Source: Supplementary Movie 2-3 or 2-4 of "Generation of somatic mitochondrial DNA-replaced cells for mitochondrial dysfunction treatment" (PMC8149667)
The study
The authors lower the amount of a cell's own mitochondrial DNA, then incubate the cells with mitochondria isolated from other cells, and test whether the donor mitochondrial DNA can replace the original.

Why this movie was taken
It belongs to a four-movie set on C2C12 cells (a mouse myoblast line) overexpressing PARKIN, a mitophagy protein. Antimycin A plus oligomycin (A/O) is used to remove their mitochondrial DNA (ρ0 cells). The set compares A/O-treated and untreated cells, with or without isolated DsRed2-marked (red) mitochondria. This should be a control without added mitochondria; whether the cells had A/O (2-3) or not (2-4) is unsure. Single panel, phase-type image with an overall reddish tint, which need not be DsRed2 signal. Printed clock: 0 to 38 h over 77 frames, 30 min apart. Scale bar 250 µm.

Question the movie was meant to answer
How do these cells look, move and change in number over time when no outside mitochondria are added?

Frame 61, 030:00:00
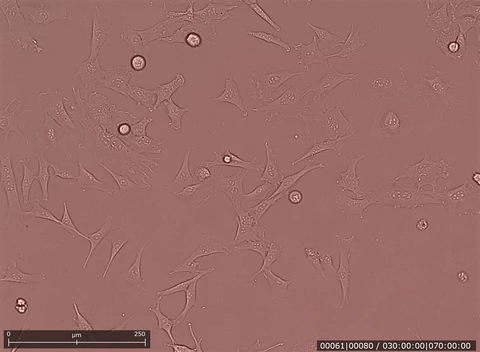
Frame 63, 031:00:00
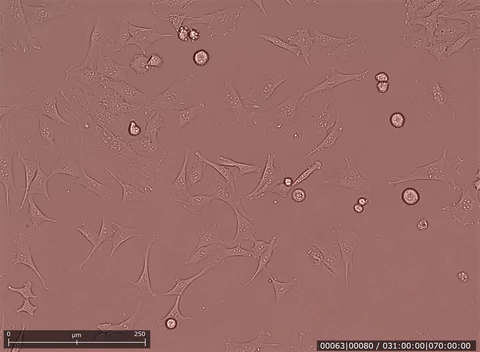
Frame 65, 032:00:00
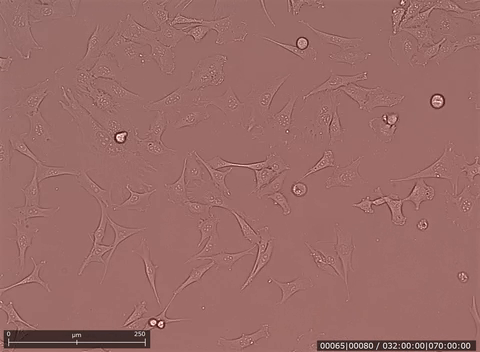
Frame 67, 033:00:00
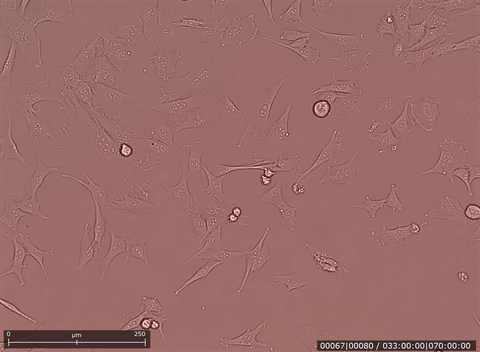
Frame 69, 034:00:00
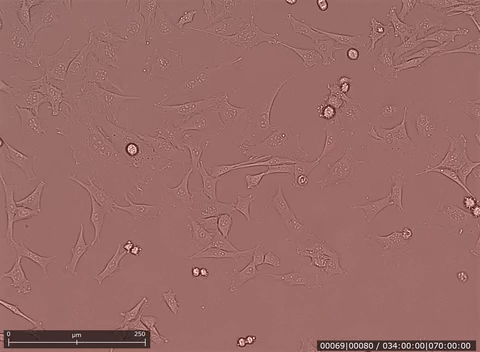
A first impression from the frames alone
A cell rounds, re-spreads as one, then keeps two abutting nuclei for at least 5 h without fusing with another cell. A large smooth sphere at 31 h is replaced by one broad flat cell at 32 h. From 32.5 h to 38 h that cell shows two granular nuclear profiles end to end in one elongated outline. Inference: failed cytokinesis made a stable binucleate cell. In a myoblast line this matters, because two aligned nuclei in an elongated cell would be read as an early myotube in a fixed image, although no fusion was seen here.

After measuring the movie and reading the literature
Failed division leaves a cell with two nuclei
One large muscle-precursor cell pinched into a dumbbell, became a single ball again for about three hours, and flattened into one cell that showed two side-by-side nuclei for the last five and a half hours of the film; two other large cells in the same film also went from dumbbell back to one ball.

Cells normally split in two after copying their chromosomes. The first reader saw a round cell at 31 h flatten into one cell with two nuclei, and inferred a failed division. Two nuclei in one cytoplasm cannot be proven here without DNA and membrane labels, and the cause was not tested. Within those limits the pixels support the reader, and hold earlier evidence they missed.

The cell rounded at 28 h and was a blebbing dumbbell at 28.5 h. Half an hour later it was one ball of 201-216 pixels outside one contact frame, while nearby daughters measure 112-132. A flat neighbour that might pass for a daughter was already present. At 32 h the ball flattened; from 32.5 h to 38 h two nucleoli clusters lay end to end in one outline, though the gap was unresolved in 3 of 12 frames. No cell approached to fuse. One link is weaker: at 30.5 h a neighbour also rounded and touched the ball. Position and size favour our track, interior brightness a swap. I put failed cytokinesis at about 85%, without separating furrow regression from re-fusion of bridged daughters.

Is it alone? A search for dumbbells that become one full-size ball recovered this cell, gave one false hit, and found two more. One stayed as bridged balls for two hours, then merged into a giant cell whose parent was already giant. The other had become one ball when the film ended. That makes 3 of 34 divisions, or 5 with two unclear cases the detector missed. MOESM6 had 0 of 28. The difference is not significant (p=0.24, or 0.058), so none is claimed. The failing cells were large (p=0.02, n=3, post hoc), but equally large cells also divided normally. Polyploidy is a plausible, untested background.

The companion control MOESM7 does not divide, and Fig. 4i shows dense untreated and sparse treated fields. This film is therefore very probably the untreated control, so loss of mitochondrial DNA is an unlikely cause.

The passages read in the source paper, the supplement read in full and Fig. 4i do not report it. Reversed constriction giving binucleate cells is established in sarcoma lines, with relatives in septin-deficient and asbestos-treated cells. What remains new is the sighting in this myoblast line, and a modest caution: two aligned nuclei in an elongated myoblast need not mean fusion.

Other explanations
1. Track swap at frames 62-63, about 10%. Against: upper sphere and dividing pair coincide (about 1 px); the lower ball needs to move 15 px, a swap 26 px; lower area 205 px matches 214 px next frame. For: interior brightness of the frame-63 ball resembles the upper sphere. If swapped, the binucleate cell still comes from a rounded cell not seen to yield two, but its furrow was unseen.

2. Bridged daughters re-fusing rather than furrow regression: counted within failed cytokinesis. For the (67,138) cell, the 2 h bridge phase makes this or late regression likely.

3. Metaphase blebbing then mitotic slippage, about 5%. Against: 27x14 px dumbbell and two discrete profiles.

4. Fusion with another myoblast, under 3%: no cell approaches in frames 63-66.

5. One lobed nucleus, or two cells closely overlapped, about 5%: notch visible in frames 66-70, but a thin membrane is not excluded.

6. For the group difference between movies: chance. Fisher 3/34 vs 0/28 p=0.24; 5/34 vs 0/28 p=0.058. No difference is claimed.

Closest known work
PMC2669054 (opened), nearest: time-lapse of myxofibrosarcoma cells; constriction stops and reverses, leaving two nuclei in one cytoplasm, and fusion is excluded for almost all. Same event and same argument. Differs: tumour cells, most multinucleate cells explained this way.

PMC4133155 (opened): SEPT7-deficient mouse fibroblasts stall with unresolved bridges and become binucleate on DIC. Resembles the (67,138) cell. Differs: genetic cause.

PMC4891019 (opened): chrysotile-treated RPE-1 and LC-HK2 cells divide, then fuse back. Differs: agent, and up to 7 h in cytokinesis.

PMC6702736 and PMC5412395 (not opened, abstracts): cytokinesis failure in detached fibroblasts and in v-Src cells.

Left as new: only its sighting in PARKIN-overexpressing C2C12 cells. Searches gave no direct match, in open titles and abstracts only.

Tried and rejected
- Reader's timing (rounding at 31 h): replaced by sphere at 28 h and dumbbell at 28.5 h.
- (120,126), frames 58-60: not a failure; the ball shrank to 129 px, one daughter.
- (293,188), frame 63: detector false hit.
- (304,124), frame 31: looked single in a small crop, two cells seen in frame 33 of a wider crop.
- A higher failure rate without added mitochondria: not supported (Fisher p=0.24 or 0.058).
- Nucleoli-span comparison with a single nucleus: uninformative.
- My earlier statement that no second event existed: wrong, corrected by checks.
- Checks returned no output; rerun as a check. Automated event lists held non-divisions and duplicates (41 and 34 raw events) and were curated by eye, unblinded; the detector missed both possible cases.

